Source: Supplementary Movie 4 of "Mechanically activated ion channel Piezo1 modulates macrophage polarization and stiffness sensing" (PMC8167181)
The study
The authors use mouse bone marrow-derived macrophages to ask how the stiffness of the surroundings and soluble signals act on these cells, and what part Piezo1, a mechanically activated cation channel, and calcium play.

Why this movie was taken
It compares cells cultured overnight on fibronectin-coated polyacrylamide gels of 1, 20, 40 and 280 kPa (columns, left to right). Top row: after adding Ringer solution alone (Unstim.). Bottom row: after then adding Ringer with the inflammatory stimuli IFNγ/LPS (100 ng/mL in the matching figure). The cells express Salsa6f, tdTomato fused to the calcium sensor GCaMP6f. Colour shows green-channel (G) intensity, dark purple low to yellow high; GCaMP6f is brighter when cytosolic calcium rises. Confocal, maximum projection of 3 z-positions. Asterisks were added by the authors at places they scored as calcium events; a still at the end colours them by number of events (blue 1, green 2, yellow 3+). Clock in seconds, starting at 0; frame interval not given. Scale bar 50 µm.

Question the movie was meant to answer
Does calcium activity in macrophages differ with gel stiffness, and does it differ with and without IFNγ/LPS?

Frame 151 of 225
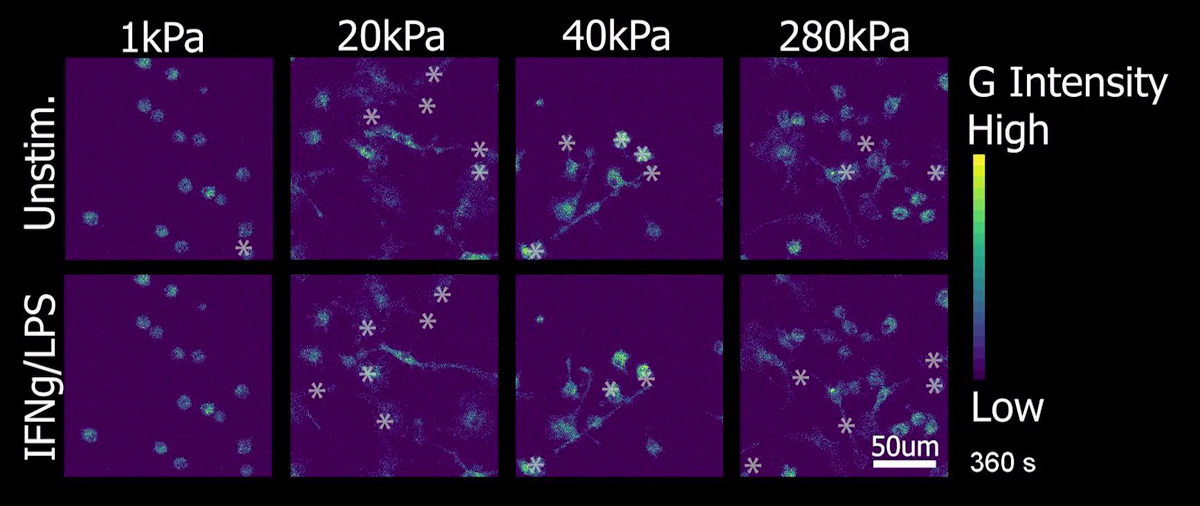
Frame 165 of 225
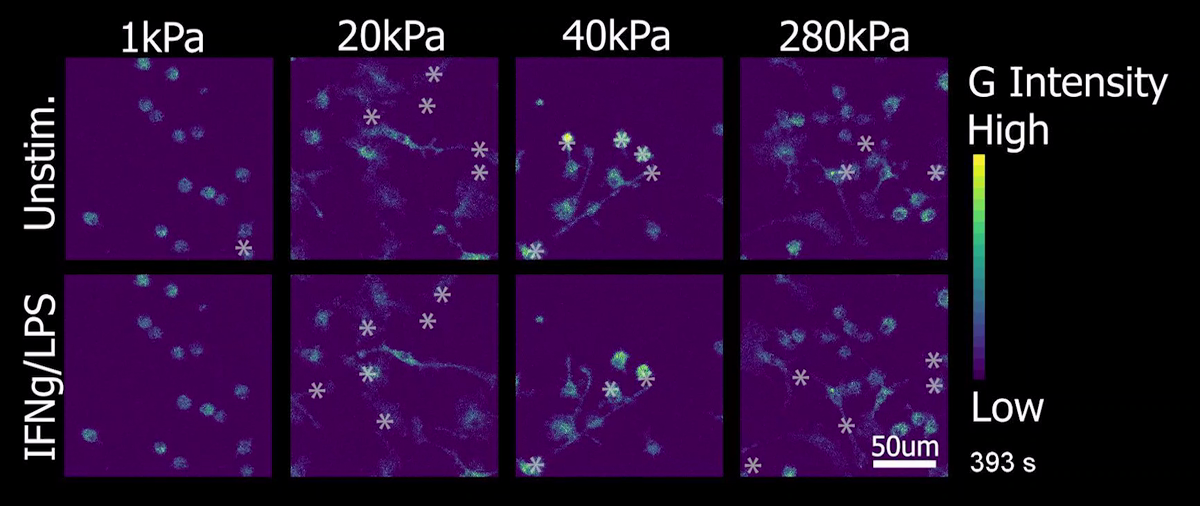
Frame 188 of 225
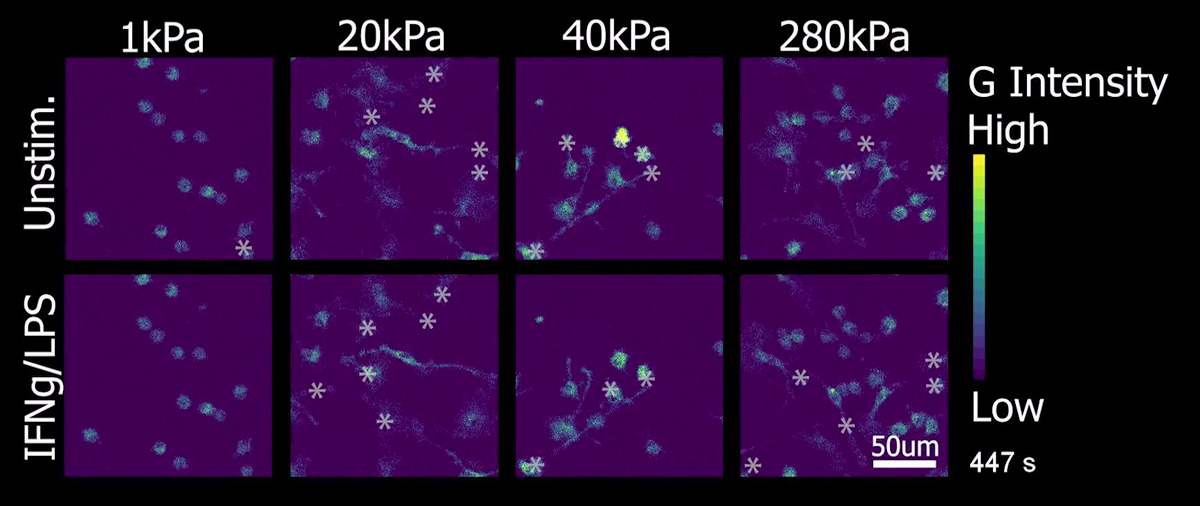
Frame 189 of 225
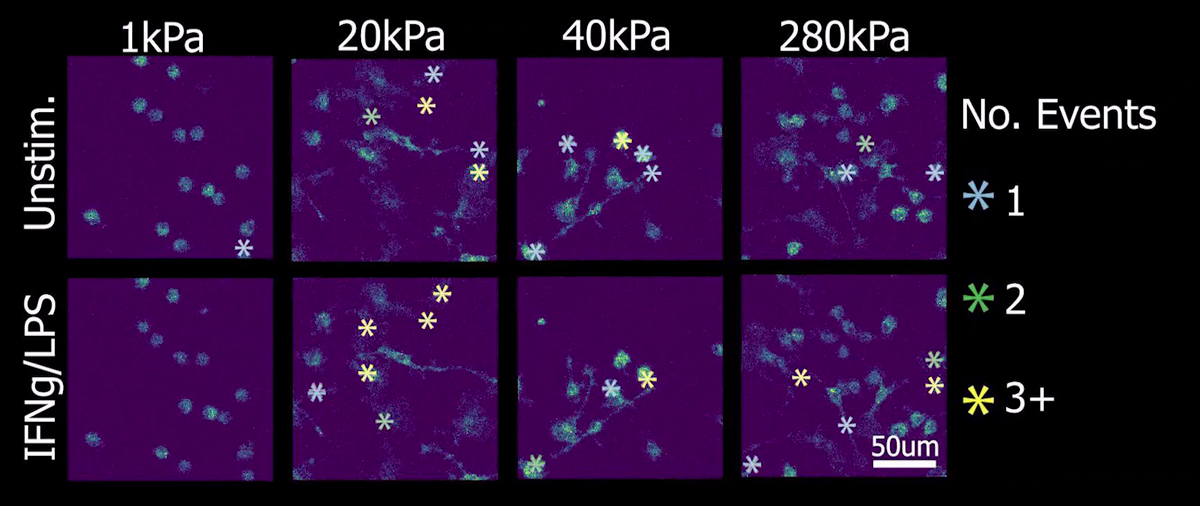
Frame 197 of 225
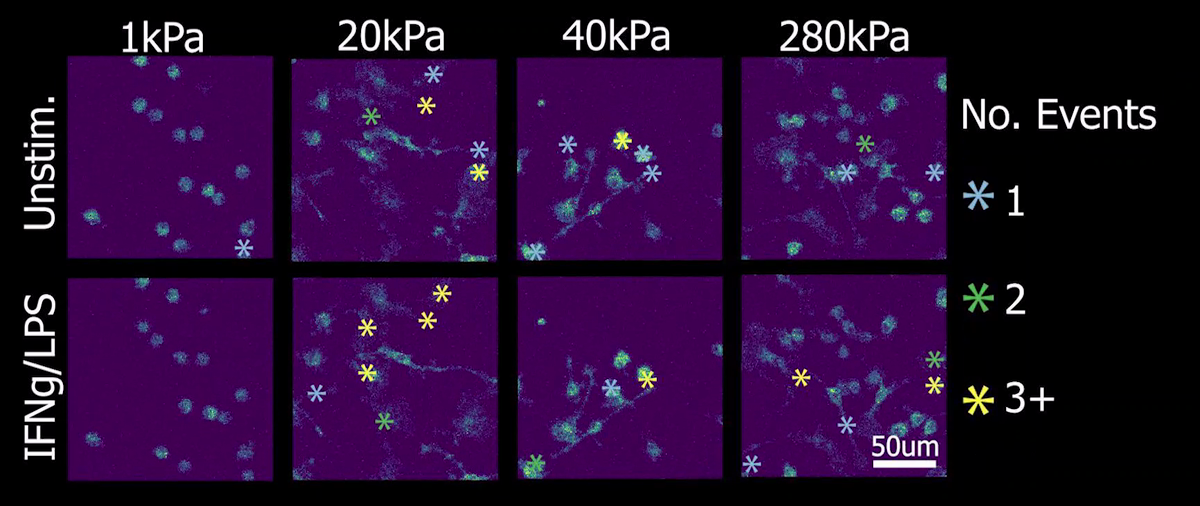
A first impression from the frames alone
A process tip with no visible signal holds near-maximal calcium for tens of seconds while the adjacent cell body stays at baseline. Seen: the spot cannot be told from background until about 381 s. It is near the top of the scale by about 387 s, dips partly near 420 s and is gone by about 447 s. At 405-411 s the signal reaches briefly down a thin stalk but the body does not rise. Established: calcium spreads only a short way against buffers and pumps, and a narrow neck isolates a small volume. Inference: the tip may act as its own signalling compartment with a sustained source, such as Piezo1 at an adhesion, store-operated entry or local stores. A detached fragment, a migrasome-like body or a small separate cell could look the same. The brief stalk signal favours a real connection. The authors score this as one event, which treats a confined signal lasting over 40 s like a brief whole-cell flash.

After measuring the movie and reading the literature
One macrophage arm lights up, its body doesn't
In one resting macrophage, the tip of a thin arm showed a high calcium-sensor signal for about 50 seconds while its cell body showed no clear rise, a single long example of the arm-confined calcium events that the paper already describes and pictures.

First, what could not be tested: this movie shows green intensity without the red channel, so calcium cannot be separated from volume at this spot, and no perturbation bears on its source. The claim rests on one event in one cell.

In the unstimulated 40 kPa panel the end of a thin process lights up late in the movie. The visible tip goes from 11 +/- 3.6 to 99 in one frame (161), sits at about 190-220 from frame 164 to 174, dips, partly recovers, and is near baseline at 188; half-maximum lasts about 50 s. The stalk brightens only around frames 170-173. The body averages 46.4 before and 45.5 during. That excludes a large rise, not one under roughly 10%, and single body strips drift: two rise by under 2 SD and the one beside the stalk falls by nearly 3 SD.

The tip was probably not invisible beforehand. Dim signal is there from the first frame, mostly under the authors' asterisk, though asterisk bleed was not tested. The IFNγ/LPS panel of the same field, without that asterisk, shows a continuous stalk with a thickened end at nearly this place. That weakens, without excluding, a fragment or separate cell: the event's bulb is wider and reaches slightly beyond the later tip.

The best explanation is an ordinary confined elevation in a process, probably two merged pulses. Confinement by geometry is inference and the source is untested. In Movie 2, one clear process-end event occurs in control cells, and a process-dominated one after Piezo1 knockdown; neither lasts 50 s.

The paper reports the phenomenon. Methods says events were 'often restricted to cell processes or specific regions of the cell at baseline', Results mentions local and global elevations, and Supplementary Fig. 8a pictures an unstimulated process event. Microglia do the same: 48% had process activity without somatic activity in one study, and events mostly stay local in another.

What is left is duration. At half-maximum, 12 other hand-picked events last 12-22 s against 50 s. But the set is incomplete, and at a low threshold another site lasts longer, about 84 s against 69 s. One spot does not make a class, so I score it low.

Side finding: the two 1 kPa panels appear to be one recording shown twice (residual correlation 0.80 against at most 0.011 elsewhere), so that column of the movie cannot show an effect of stimulation. This says nothing about the paper's plotted counts.

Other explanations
1. Separate small cell or fragment at the process end: about 12%. For: bulb about 12 px wide, roughly 9 um by a scale bar read by eye; it extends slightly beyond the tip seen later, so something could have left in between. Against: continuous stalk with an enlarged end in the later row; stalk brightens in frames 170-173.
2. Cytoplasm arriving or moving into focus: about 6%. For: no red channel; one body strip beside the stalk dims during the event. Against: jump from 16 to 99 in one step, fixed place, dim signal already there, stalk and neighbours steady at onset, three z positions projected.
3. Display, compression or asterisk artefact: about 2%. Against: sustained over many non-repeated frames, graded, and seen outside the asterisk. Compression bleed could only affect the dim baseline.
4. Mechanisms inside the best explanation, all untested: Piezo1 at an adhesion, store-operated entry, local store release. The siPiezo1 event in Movie 2 shows that knockdown does not abolish process events but residual Piezo1 is not excluded.

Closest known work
Nearest: PMC8167181 (source, opened): same cells and probe, events confined to processes at baseline. Left as new: only the length of this one event.
PMC12772526 (opened, passages): microglia in vivo; activity mostly in processes and tends to stay local, with stops at branch points; related macrophage, different setting.
PMC7402678 (opened, passages): 48% of microglia had process activity without somatic activity; same separation, different cell.
PMC13171100 (opened, passages): meningeal macrophages in vivo; propagating intracellular Ca2+ activity and event durations; not process tips in culture.
PMC6685976 (opened, passages): local Piezo1-dependent flickers, more often at the cell periphery; TIRF, other cell type.

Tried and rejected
Repeated frames as the cause of the plateau: rejected, repeats are isolated. Focus shift or global scaling: not supported, neighbours unchanged at onset. Spot absent beforehand: not supported, with the asterisk-bleed caveat. The detector of a check found the known events but also many slow false ones, so it was not used for counts; 13 sites were remeasured at half-maximum. Movie 2 search: clear events 8-18 s; longer, weaker detections (22-53 s) were near noise and were neither accepted nor excluded by eye. The neighbouring unasterisked tip rises from about 20 to 37 near frame 64 for 17 s; its body also rises slightly, to about 41 from 38.7 +/- 1.4, so it is a weaker example of confinement.

